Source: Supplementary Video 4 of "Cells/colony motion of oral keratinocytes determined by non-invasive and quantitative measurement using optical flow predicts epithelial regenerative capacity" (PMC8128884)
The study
The authors grow human oral mucosa keratinocytes from patient samples as a 2D monolayer, film first-passage cells by phase contrast, and calculate motion speed from the images without labelling the cells. They compare a standard culture protocol with metabolic challenges (diluted medium or no feeding).

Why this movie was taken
It is the example of the longer no-feeding challenge, called 7dNoF. The medium was not changed, and by the methods imaging took place six days after the last medium change. Images are phase contrast, ×4 objective, a single full-screen field, no fluorescence. The blue marks are displacement vectors drawn by the optical flow software between consecutive frames; they are not a stain. Images were taken every 8 min for 4 h (31 images; this file has 30 frames, probably one per pair of consecutive images). No clock is printed. Scale bar 100 µm.

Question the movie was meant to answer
How much do the cells and colonies move under this culture condition, and where in the field is motion detected?

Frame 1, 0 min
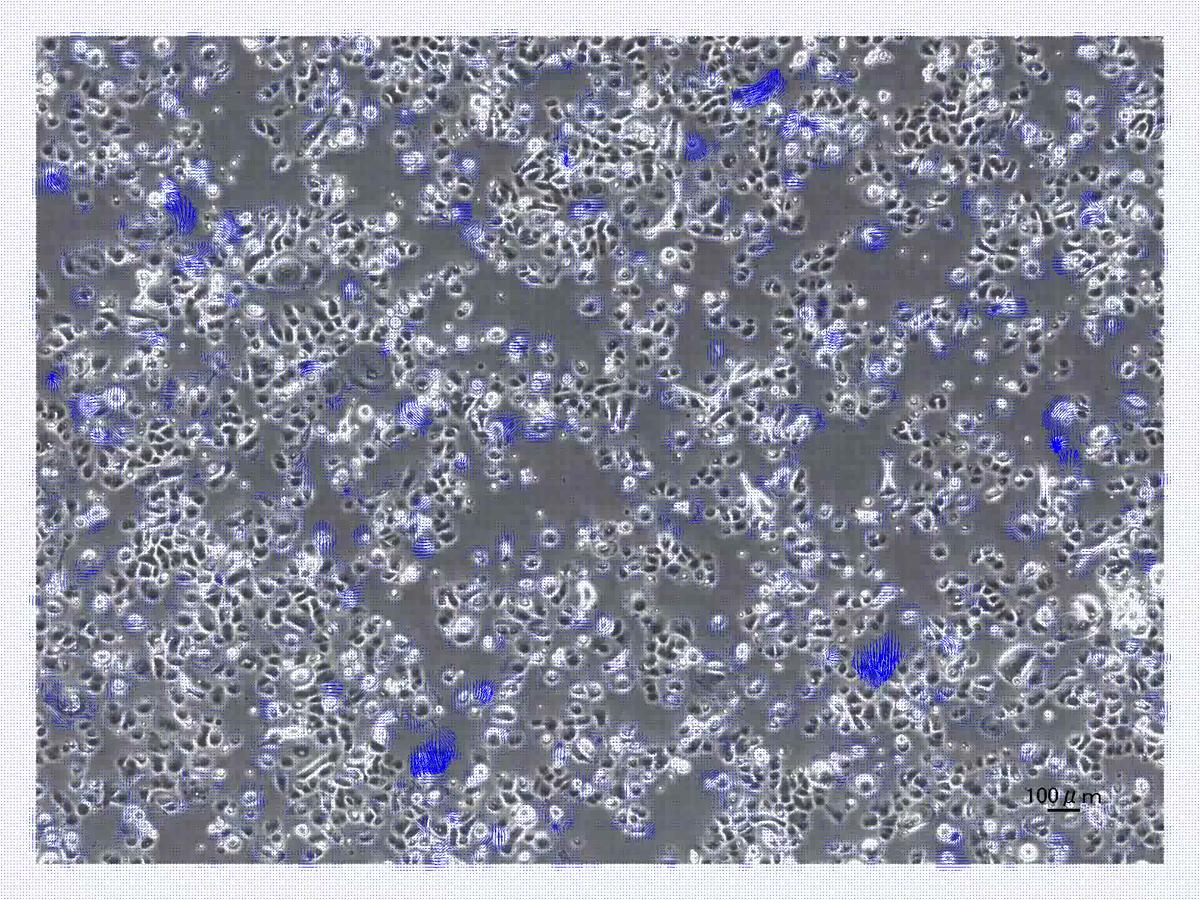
Human oral keratinocytes are growing here as a first-passage monolayer, crawling on the dish and meeting neighbours to form colonies. In keratinocytes generally, actin-driven lamellipodia push the front forward, integrins grip the substrate, myosin pulls up the rear, and cadherin junctions couple neighbours. This machinery consumes ATP and is stimulated by growth factors such as EGF. Six days without fresh medium probably depletes nutrients and growth factors and lets waste build up, so the experiment asks how much movement the cells sustain.

The culture is alive but patchy and uneven. Small, compact cells form loose islands separated by bare substrate, so available space is not what limits migration. Among them lie a few large, flattened cells, possibly differentiating, some elongated ones, and many rounded, phase-bright cells, which could be weakly attached, dying or dividing; one frame cannot separate these.

Displacement over this first interval is very unequal. Most packed cells carry only short vectors, whereas long ones gather at a few isolated spots, often around rounded cells or in gaps beside islands. No whole colony shows a shared, directed flow. The strongest patches may therefore reflect single cells crawling, or loose cells drifting or detaching, which would register as motion without active migration.

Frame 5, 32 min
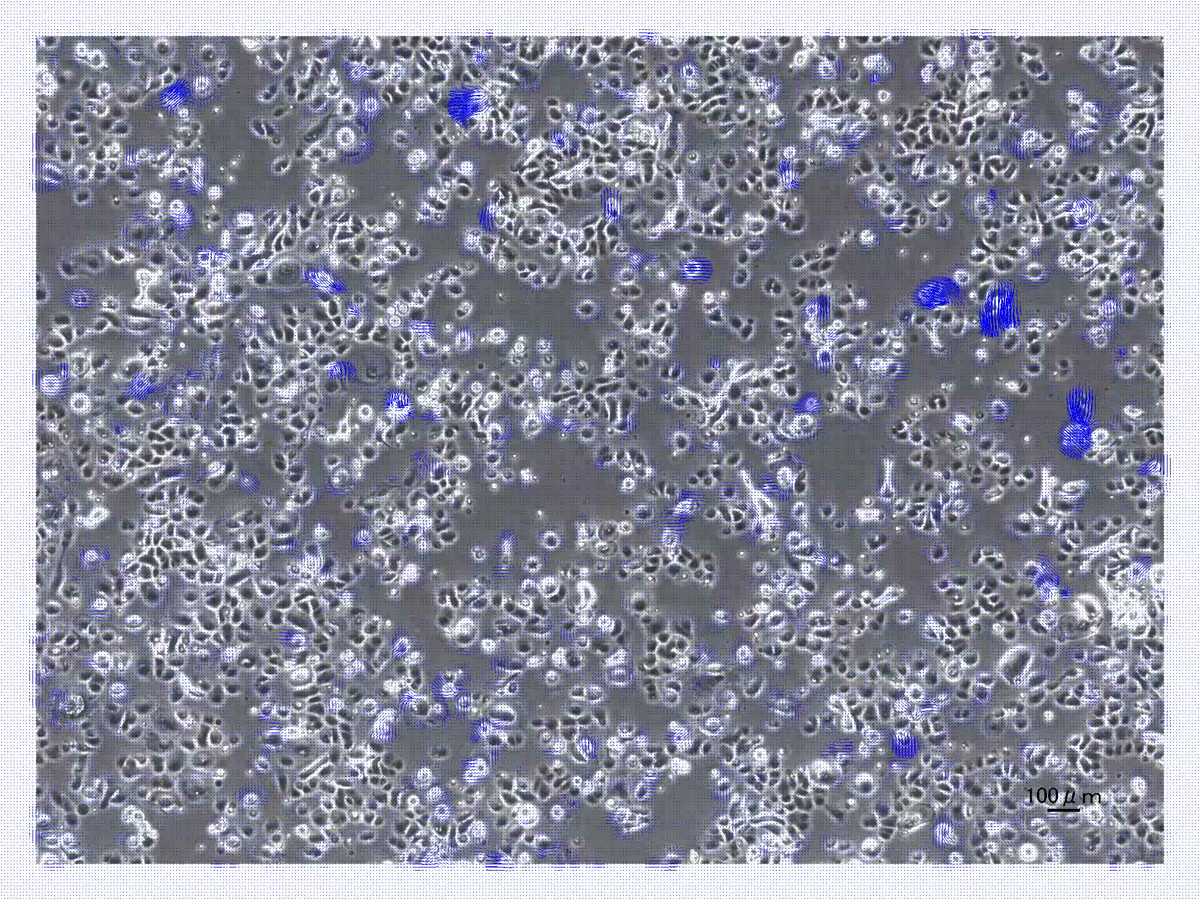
Over these 32 minutes most keratinocytes hold their places: the islands keep their outlines and the bare gaps stay open. The spindle-shaped and large flattened cells also barely shift, which suggests firm attachment, and neighbour contacts probably help restrain the packed cells.

Motion instead comes from a changing minority. Most strong vector patches fade within one to three 8-minute intervals while new ones arise elsewhere, so individual cells are moving in bursts. One site persists throughout, among rounded cells beside a gap near the right edge, and its vectors change pattern between intervals rather than forming one steady stream. Patches wider than a cell need not mean group movement, because optical flow spreads displacement over neighbouring pixels.

Brief, scattered bursts fit loosely anchored cells that roll, drift or detach, but fast solitary crawling is also possible. Some cells therefore remain mobile without feeding, though the movie alone cannot show that starvation holds the others still.

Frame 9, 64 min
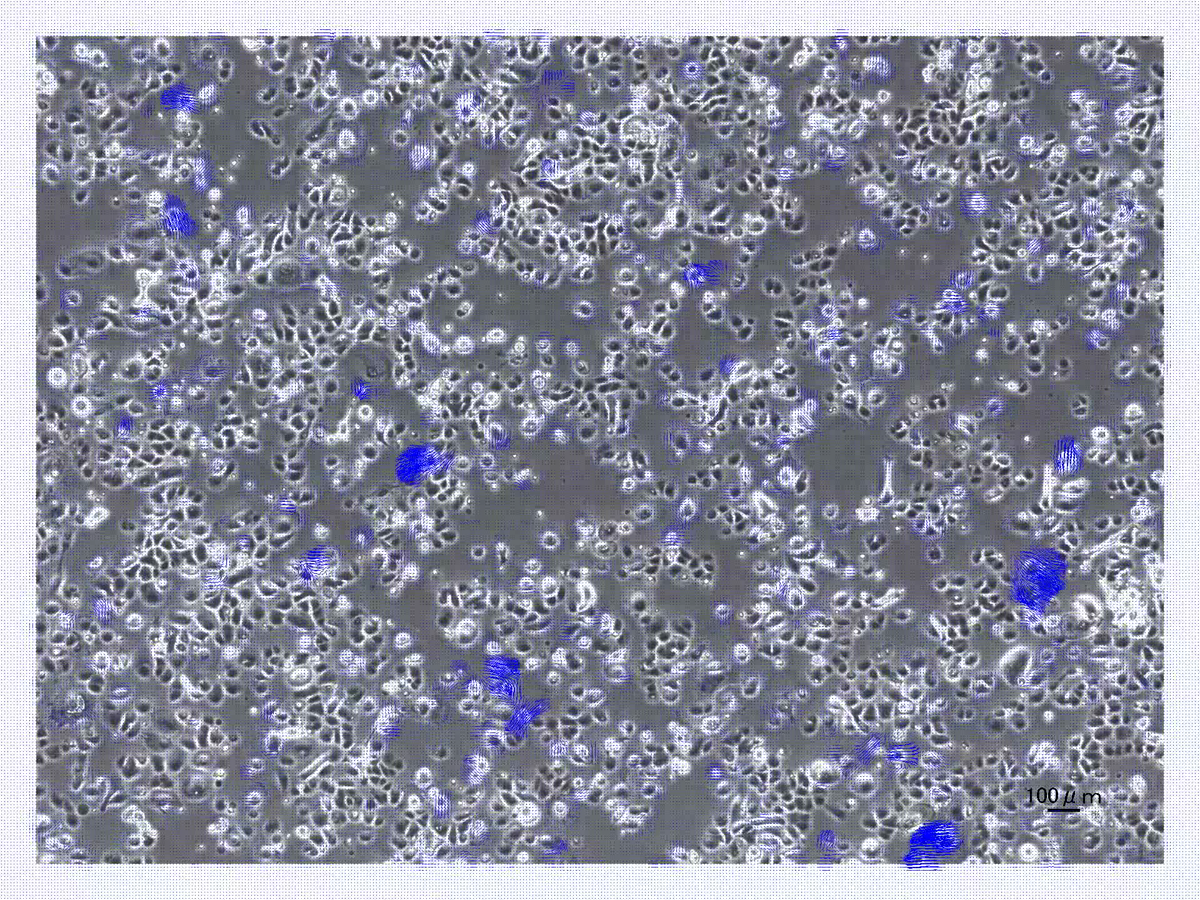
The culture remains mostly static and is becoming quieter, with movement confined to a small and changing set of cells. Packed islands keep their neighbours and the open gaps are not invaded, so no colony edge advances as a sheet. Detectable motion now covers about 11% of the field, down from about 14% at the start, with fewer strong patches. The motion beside the large gaps toward the upper right dwindles over this interval.

Some places are repeatedly active. Beside a gap in the left-central culture, motion recurs from 40 to 64 min. It spans several cell widths at 48 min, then contracts to one large rounded cell at 56 min, while the surrounding cells stay put. That argues against a colony surge; probably a loose cell was displaced too far for optical flow to match cleanly. Weakened integrin adhesion would allow such rocking or drifting, although crawling or blebbing remains possible. In the lower centre, loose cells are active at most time points and again strongly at 64 min.

Near the right edge, a rounded cell appears to move about 60 µm and come to rest beside an elongated cell, where its motion persists at a lower level. Reattachment is one possible reading. A stronger burst starts about 400 µm away at 64 min.

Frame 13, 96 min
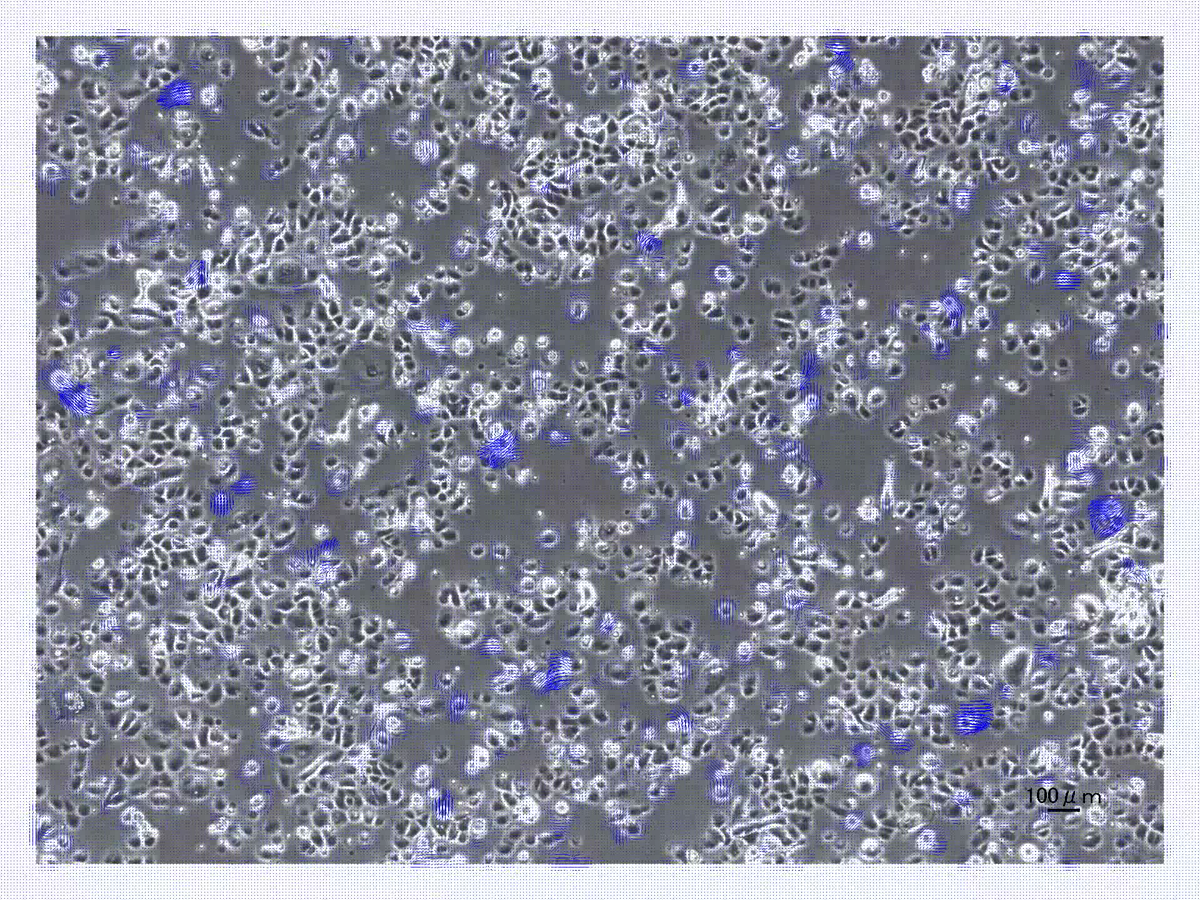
The colonies remain anchored while loosely held cells at their margins keep moving intermittently. Packed islands keep their outlines and the central gap stays open, so contacts and substrate adhesion appear to hold, with no sheet migration starting.

One loose cell probably changes sides of a colony arm. The large rounded cell seen left of the central gap at 72 min is gone at 80 min, and a similar cell sits at the gap's upper-left margin, about 230 µm away, where none was before. Between the two places stands a column of attached cells that is not disturbed. If this is one cell, it averaged nearly 30 µm/min, far beyond keratinocyte crawling, so it probably drifted or rolled over its neighbours. Identity is not proven, but the paired loss and gain favour one cell. Motion at the margin peaks at 88 min and partly calms by 96 min. Rounded cells in the lower centre also stay restless.

Strong patches are fewer at 72 min, then a large one flares at the top of the field at 80 min and fades. By 96 min motion has returned at the upper left, and a new site appears at the right edge about 200 µm from the earlier one, where the rounded cell is now nearly quiet. Motion covers 10–12% of the field throughout, so this interval fluctuates around a level lower than at the start.

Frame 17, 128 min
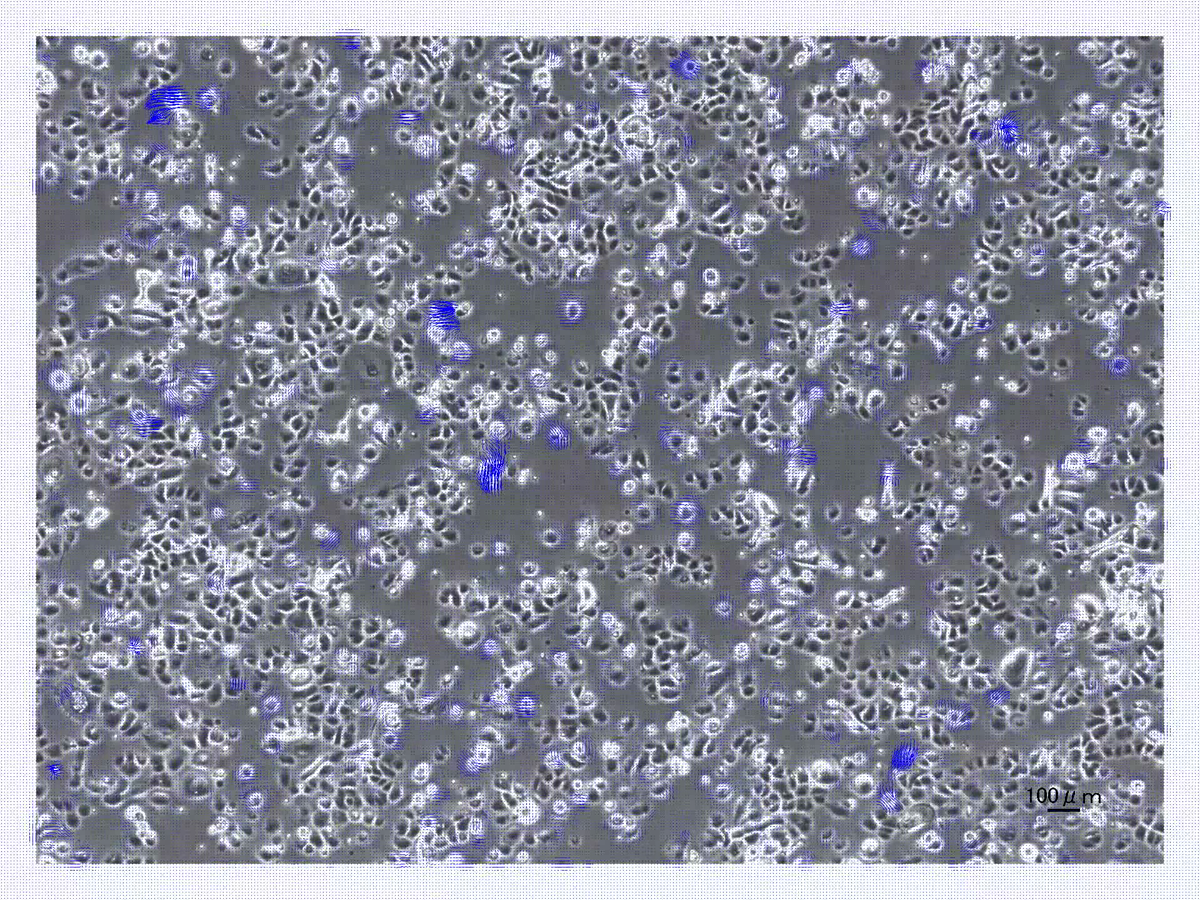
The colonies remain anchored, while a few rounded cells at their margins keep shifting without settling. Packed islands and the large flattened cell left of the central gap hold their positions, and the gap stays open, which fits intact adhesion and no sheet advance.

The most mobile site is the gap's upper-left margin, so its calming at 96 min was only a lull. Motion grows there through 104 and 112 min, then narrows, and the vectors turn from mainly sideways to mainly along the margin by 120–128 min. A whole-dish current would move loose cells together, so a poorly attached cell swinging about a tether is likelier; active crawling with turns remains possible.

At lower right, activity shifts about 260 µm between 96 and 120 min. More than one rounded cell is present, and the place active at 120 min already held its own rounded cell at 104 and 112 min, so separate loose cells are moving in turn. The left- and right-edge bursts fade, whereas a site near the upper-left corner of the field reactivates at 128 min. Overall, detectable motion shrinks from about 12% to under 10% of the field. The culture is quietening slowly even though single loose cells still flare, which could reflect falling energy or growth-factor drive, or cells settling.

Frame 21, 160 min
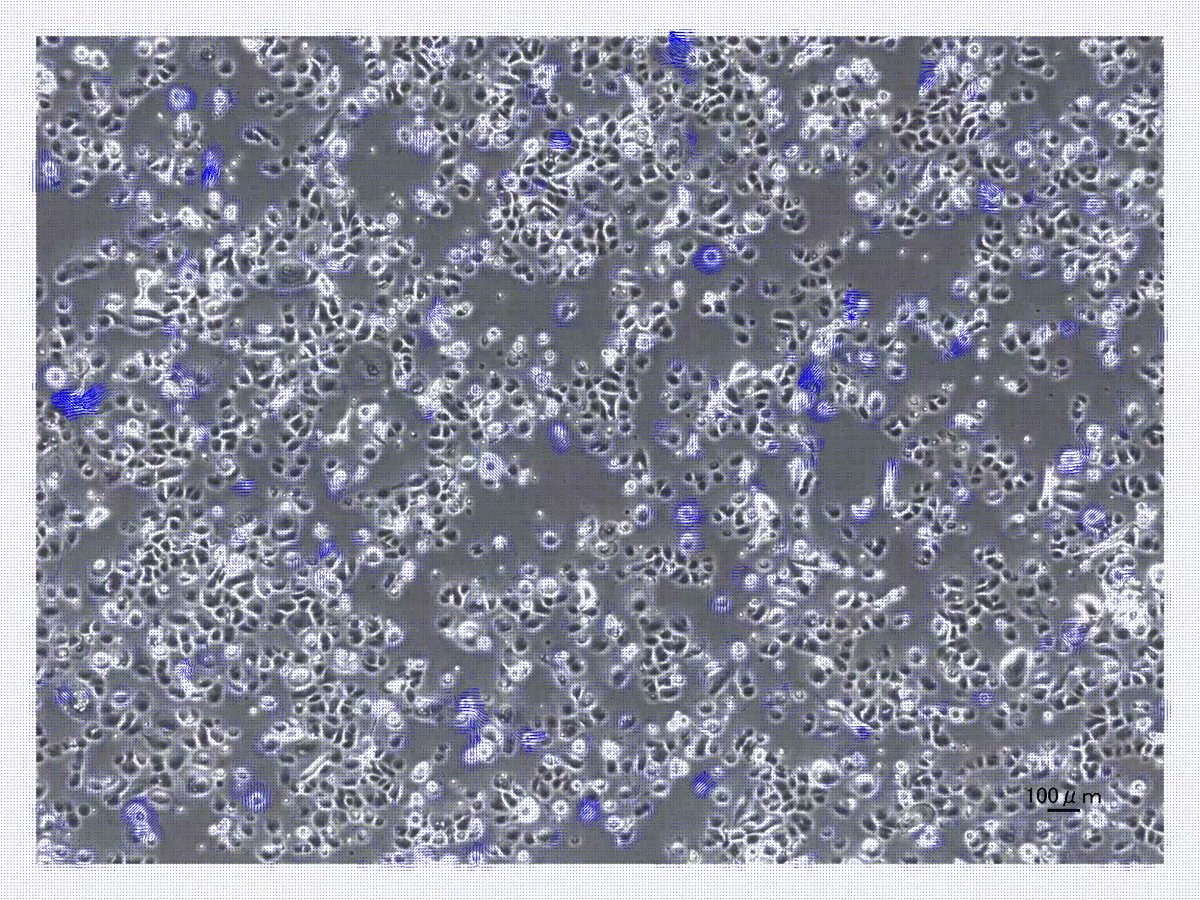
The packed keratinocytes stay anchored, and the largest movements again come from loose rounded cells beside gaps. The upper-left margin of the central gap remains the most mobile site. Its motion widens at 136 and 144 min into two neighbouring patches spanning nearly 300 µm, reaching back over the column of attached cells behind the margin. It narrows to one patch at the margin by 152 min, and at 160 min only weak vectors surround one large rounded cell there. The attached cells keep their arrangement, so this was not a colony surge. One weakly held cell that moved over its neighbours and returned would fit, which supports loose or tethered movement over steady crawling, but its path is hidden beneath the vectors.

In the lower centre, two loose cells that lie side by side at 128 min separate. Each moves roughly 100 µm in a different direction by 160 min, which splits the activity into two patches. Such independent paths argue against a shared current, and probably reflect rolling or crawling of weakly held cells. Motion returns at the left edge by 160 min, while the moving share of the field stays near 10%, so the earlier decline has levelled off.

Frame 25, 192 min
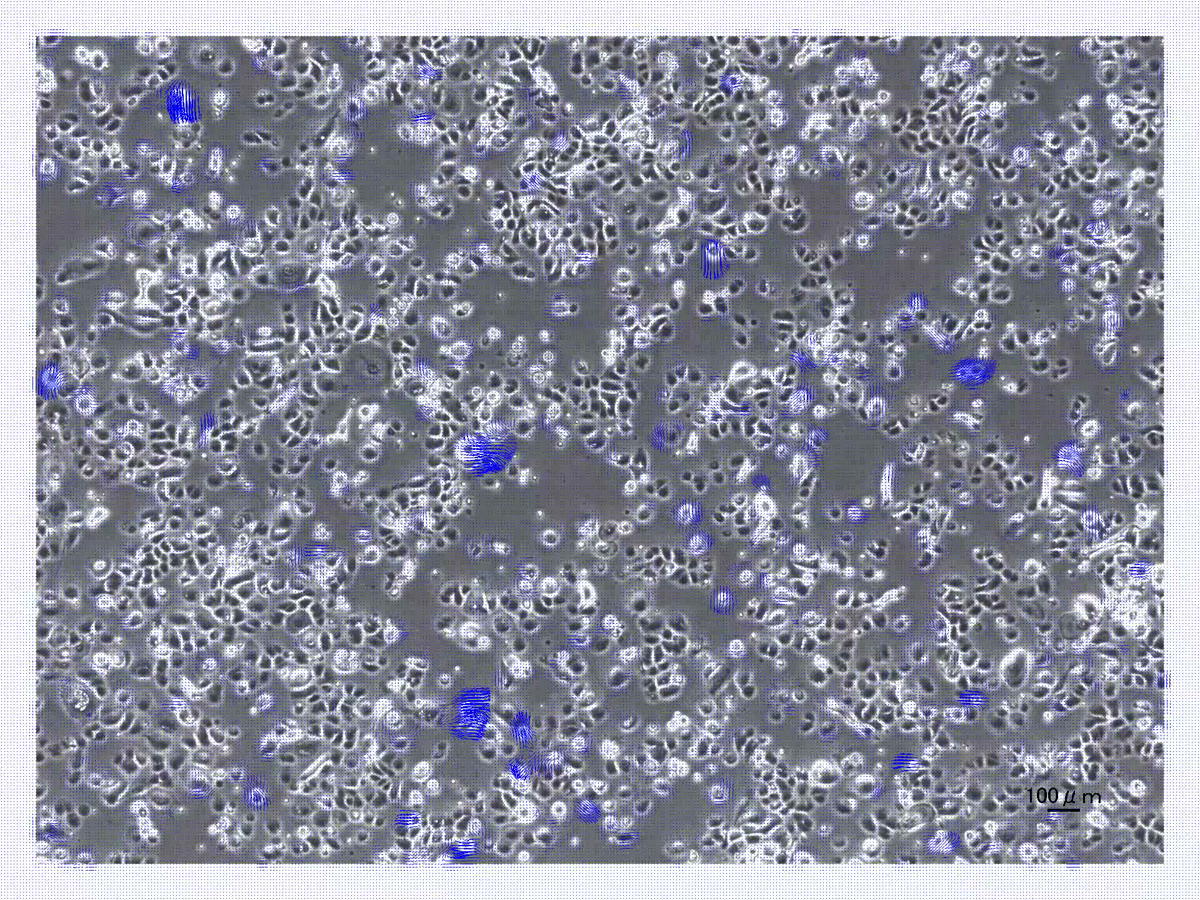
The packed keratinocytes still hold their substrate and neighbours, and after a lull at 168 min a few loose cells become mobile again. The large rounded cell on the left margin of the central gap, only weakly moving at 160 and 168 min, has strong motion around it in all three following intervals. Its vectors turn from mainly along the margin at 176 min to mainly across it, and by 192 min it lies about 100 µm from its 168-min position, back toward the attached cells, which stay put. It is therefore travelling as well as turning, probably by rolling or on weak adhesions, although crawling could contribute.

In the lower centre, separate loose cells act in turn. A bright pair shifts roughly 90 µm around 176 min, giving the strongest burst, whereas the renewed motion at 192 min surrounds other rounded cells about 150 µm away.

In the right-hand gap, a rounded cell next to the small island at its upper edge moves about 100 µm into bare space between 168 and 184 min, and is strongly active again at 192 min. That is a single cell leaving its neighbours, not an advancing colony edge. A burst at the upper left also shows that motion has not died out.

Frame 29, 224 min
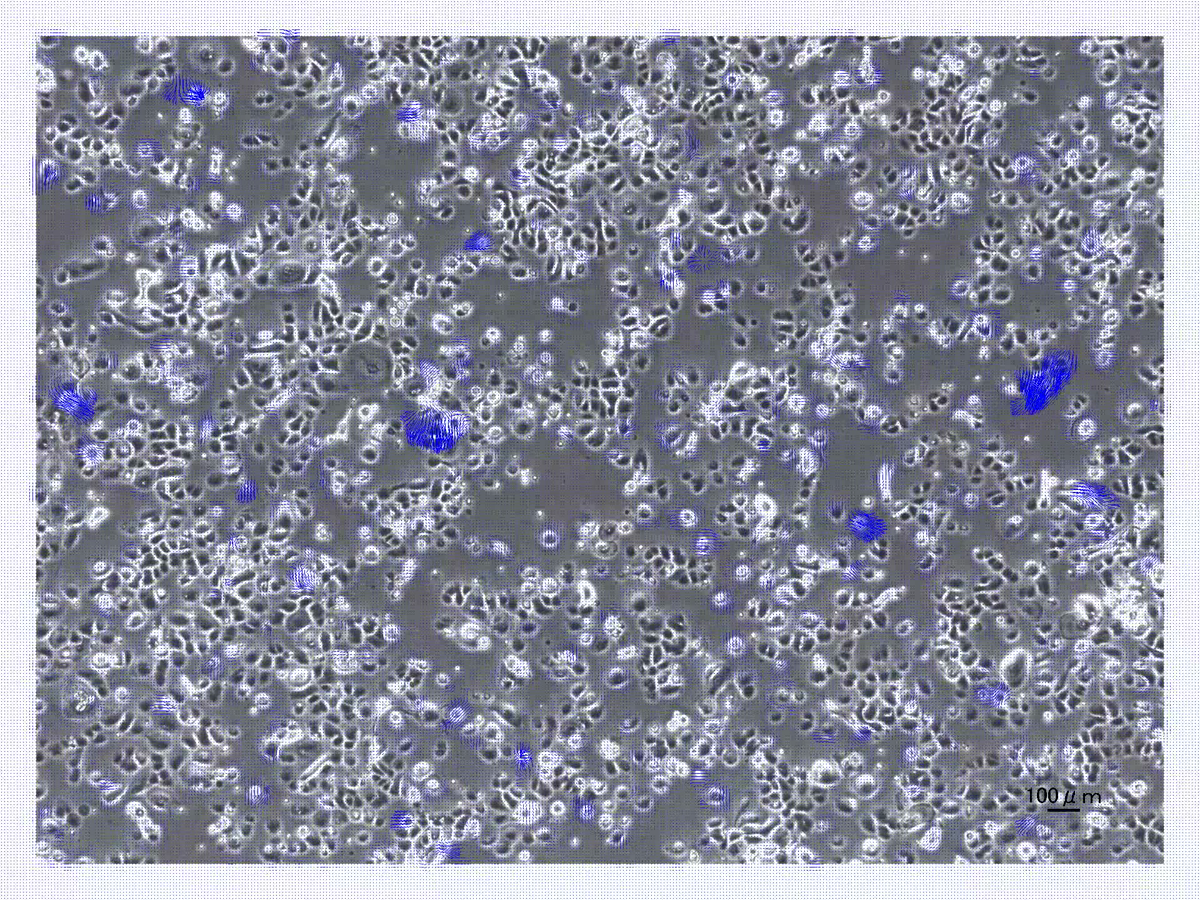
The packed keratinocytes remain anchored while loosely held cells pass through another lull and rebound. At 208 min, strong motion is largely confined to the left edge, as the central-margin, lower-centre and upper-left sites all weaken together. The large rounded cell of the central margin nevertheless keeps travelling, about 90 µm between 192 and 216 min, until it lies against the column of attached cells. By 224 min strong motion spreads over that column, so the lull was not a shutdown.

The loose cell in the right-hand gap crosses bare substrate. It is recognisable at 208 and 216 min, and its activity moves rightward about 225 µm between 192 and 224 min, in uneven steps, ending in its strongest burst. The average of roughly 7 µm/min is several times the usual crawling speed of single keratinocytes, so drifting or rolling is likely. Nearby attached cells do not follow, which argues against a stream of medium strong enough to shift the colonies.

Below that gap, a rounded cell beside a spindle-shaped one holds almost still until 200 min. Its motion then strengthens, and by 224 min it has moved about 35 µm away from a small bright body next to it. It seems to be leaving its place, perhaps because adhesion is failing or because it has begun to crawl. Loose cells therefore probably differ in how firmly they are attached.

